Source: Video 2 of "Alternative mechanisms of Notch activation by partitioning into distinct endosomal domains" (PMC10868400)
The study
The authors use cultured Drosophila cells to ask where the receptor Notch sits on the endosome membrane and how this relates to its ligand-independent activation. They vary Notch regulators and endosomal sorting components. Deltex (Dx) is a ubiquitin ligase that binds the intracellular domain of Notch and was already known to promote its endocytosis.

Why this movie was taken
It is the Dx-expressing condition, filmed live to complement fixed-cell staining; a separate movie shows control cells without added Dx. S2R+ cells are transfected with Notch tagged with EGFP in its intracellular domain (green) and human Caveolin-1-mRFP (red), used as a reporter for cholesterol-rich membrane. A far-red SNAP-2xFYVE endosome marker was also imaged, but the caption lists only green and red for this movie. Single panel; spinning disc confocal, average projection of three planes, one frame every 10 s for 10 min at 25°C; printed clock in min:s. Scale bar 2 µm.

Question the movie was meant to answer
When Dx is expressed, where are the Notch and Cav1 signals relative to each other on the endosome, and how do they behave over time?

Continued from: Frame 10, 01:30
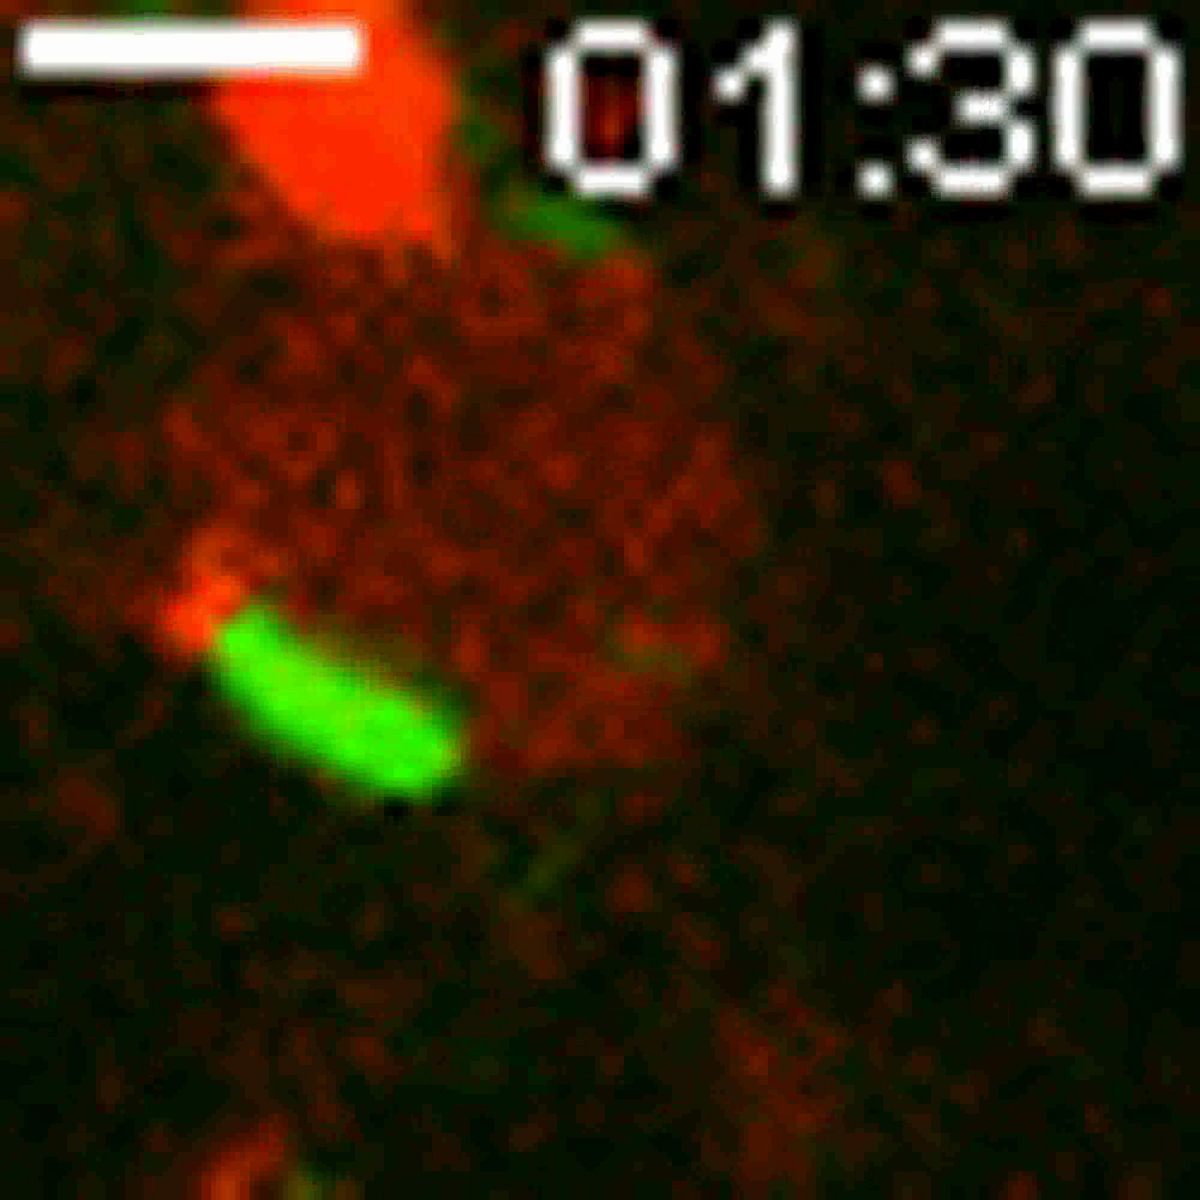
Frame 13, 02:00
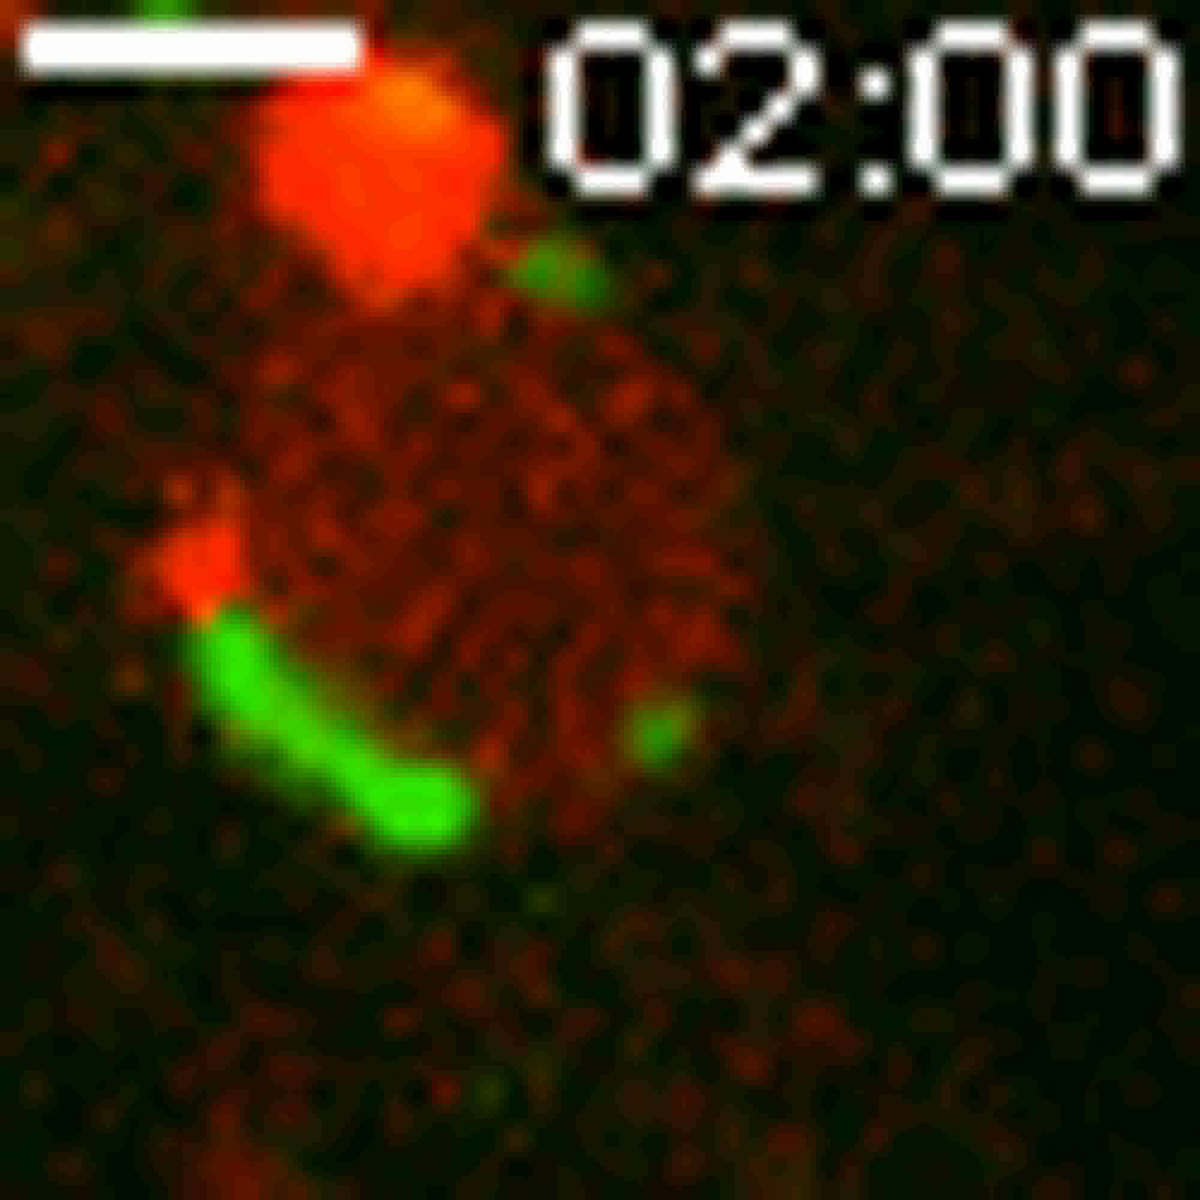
The Notch domain spreads along the endosome edge while its border with Cav1 holds. From 01:30 to 02:00 the band lengthens from about 1.7 to 2 µm and thins in the middle, leaving a thicker lobe at the end away from Cav1. Notch probably redistributes within one continuous domain, although a change in endosome tilt could look similar.

The Cav1 cap is replenished or rearranged. A Cav1 structure appears beside the large mass at 01:40, is replaced by a faint, broken trail along the rim toward the cap at 01:50, and is gone by 02:00, when the cap is compact and brighter. Cav1 membrane may have flowed along the rim to the cap, or a separate carrier may have left focus.

The large Cav1 mass rounds up against the endosome without visibly merging. It now shows weak Notch overlap in one part, so it may not be Notch-free. The Notch arc beside it shortens to a spot, and another Notch spot appears on the rim about 1 µm beyond the main band, perhaps returning to focus.

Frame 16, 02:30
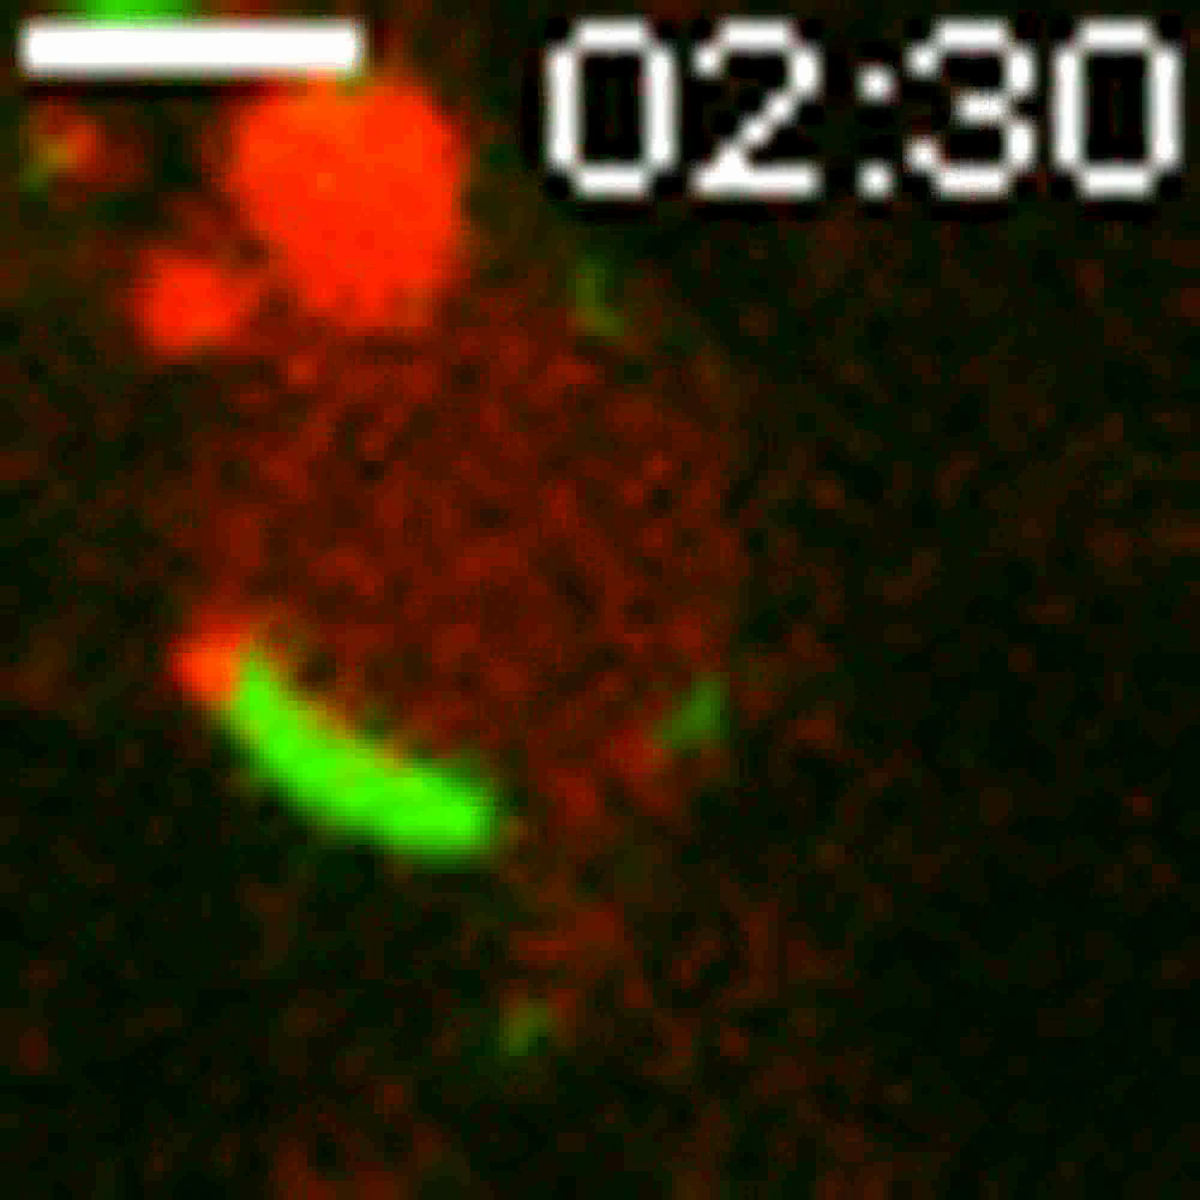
The Notch domain evens out while keeping its place on the endosome edge. The lobe farthest from the Cav1 cap is still the thicker end through 02:20, but by 02:30 Notch forms a nearly uniform band, slightly shorter than before. This second smoothing again fits receptor that is mobile within a confined domain.

The Cav1 cap shifts about half a micrometre and stays against the same end of Notch. Their signals overlap briefly at 02:10, then the cap shrinks, so the border persists even as the amount of Cav1 beside it varies. A weak Cav1 fringe along the band's inner side suggests incomplete separation or projection.

Another Cav1 structure appears beside the large mass at 02:20, and both shift toward the endosome by 02:30, probably as neighbouring carriers. The mass's weak Notch overlap is gone by 02:20, so that Notch was probably projected or transiently associated. The small Notch spot beyond the band persists on the rim without joining it, while the one beside the mass fades.

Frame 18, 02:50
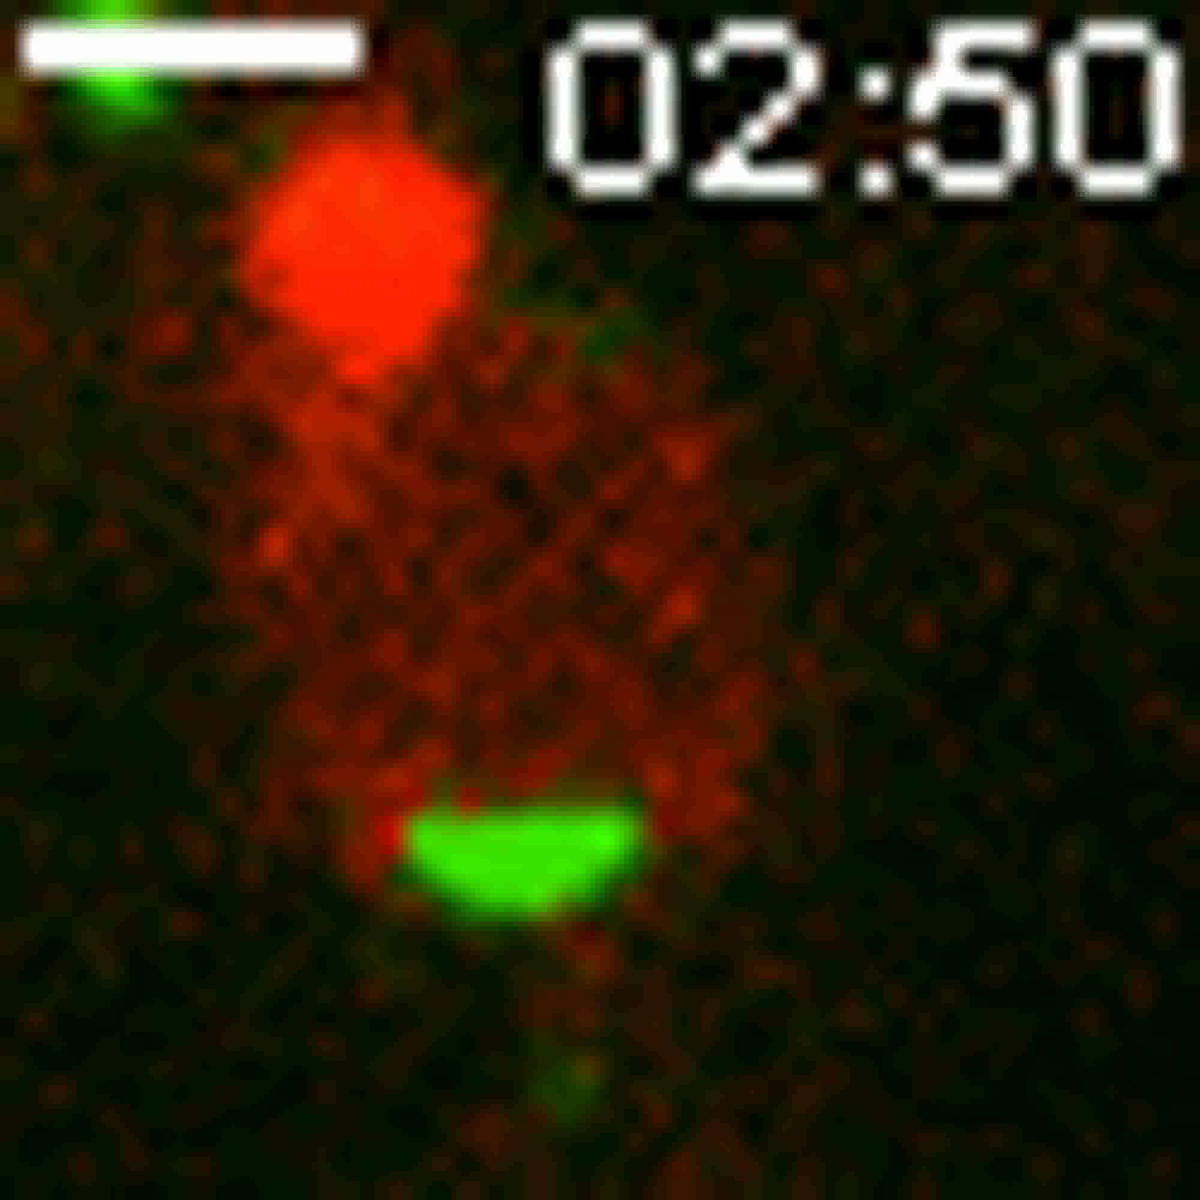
The Notch domain contracts and moves around the endosome without dispersing. At 02:40 Notch pools into a thick lobe at the end away from Cav1, leaving a narrow neck toward the cap. By 02:50 it forms a compact half-moon about 1.4 µm long, flat toward the endosome and bulging outward. A mobile domain minimising its border could round up this way, but at this thickness the membrane is probably bulging or tilted rather than seen strictly edge-on.

Notch's centre shifts about 1 µm, roughly three times the endosome's drift, so it is not anchored to one stretch as earlier notes implied. It may slide in the membrane, or the endosome may turn: the fading Notch spot on the side rim shifts in the same rotational sense, though the one near the large Cav1 mass does not.

The Cav1 cap travels with Notch, then dims sharply, leaving faint Cav1 at the border. A diffuse Cav1 trail now extends from the large mass, perhaps Cav1 redistributing along the rim, but focus changes could contribute.

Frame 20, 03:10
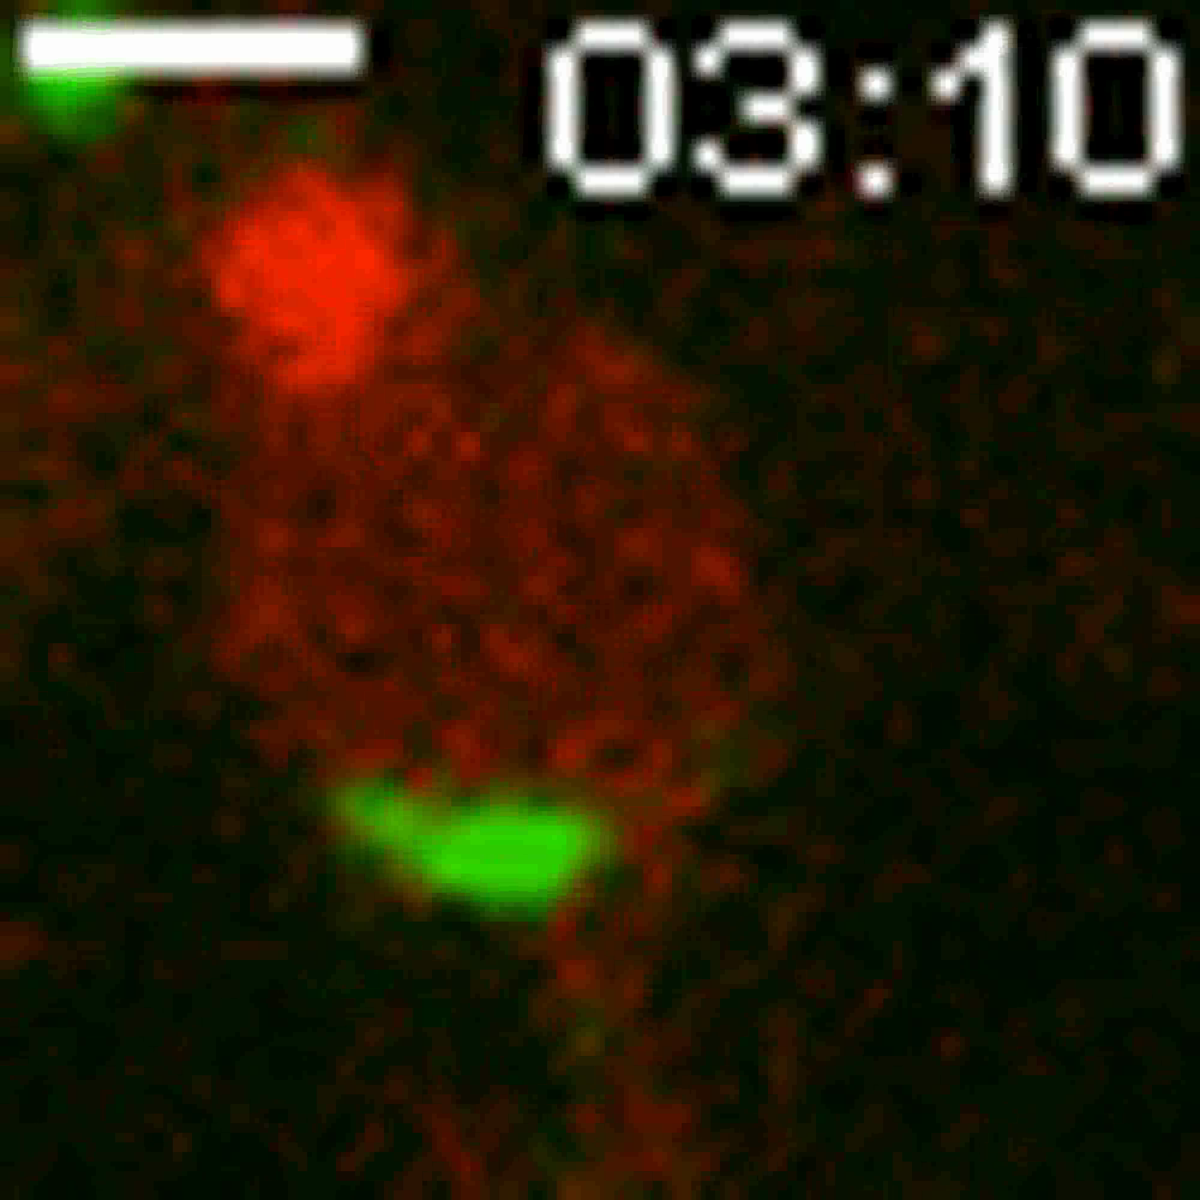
The Notch domain stretches along the endosome edge again and stays compact even after its Cav1 cap disappears. The half-moon becomes asymmetric by 03:00, and by 03:10 it has a thick lobe and a thinner tail reaching into the edge where the cap had been, about 1.7 µm overall. Notch probably moved into membrane that Cav1 vacated, although tilt could also expose a tail. Since Notch does not spread around the rim within these 20 s, a bright Cav1 cap does not seem necessary to confine it. Only faint Cav1 lies beside the thick end, and a weaker cholesterol-rich border could remain undetected.

The large Cav1 mass shrinks and dims while moving about 0.4 µm, with the Notch punctum beyond it shifting the same way, and its trail toward the endosome fades. Because the endosome rim does not brighten, these frames do not support delivery of Cav1 there. Defocus is likelier, as Notch also dims at 03:00 before partly recovering.

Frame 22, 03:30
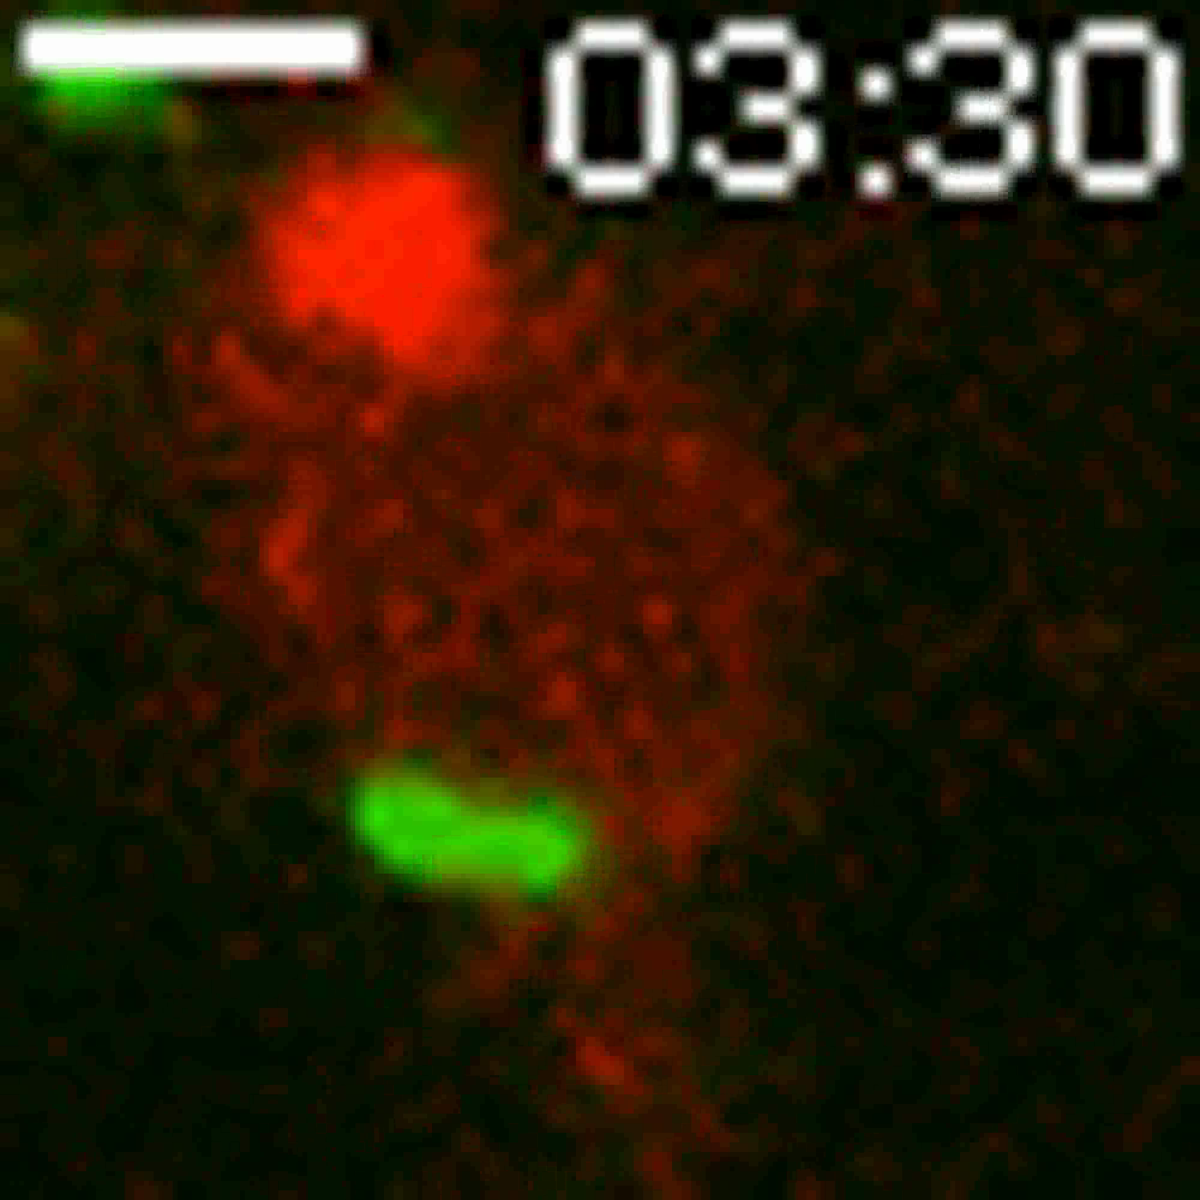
The Notch domain contracts and re-extends within 20 s, staying on nearly the same part of the endosome edge. By 03:20 it has pulled into a compact oval about 1.1 µm long, with only a faint remnant of its tail. By 03:30 it forms a two-lobed band about 1.5 µm long, its former tail end now as thick and bright as the other. The domain's total Notch signal dips by about 15% at 03:20 and then returns, so some of the tail probably tilted or left focus, while the rest of the change fits receptor redistributing within a confined patch.

Cav1 does not rebuild a bright cap. Weak Cav1 near the opposite end of Notch leaves little overlap, so the two remain segregated.

The large Cav1 mass brightens and enlarges again while shifting about 0.4 µm along the endosome's far pole, supporting defocus over Cav1 loss for its earlier dimming. It tapers toward the endosome at 03:20, and thin Cav1 streaks appear along the adjacent side by 03:30. These could be rim membrane or small tubules coming into focus; transfer from the mass is not shown.

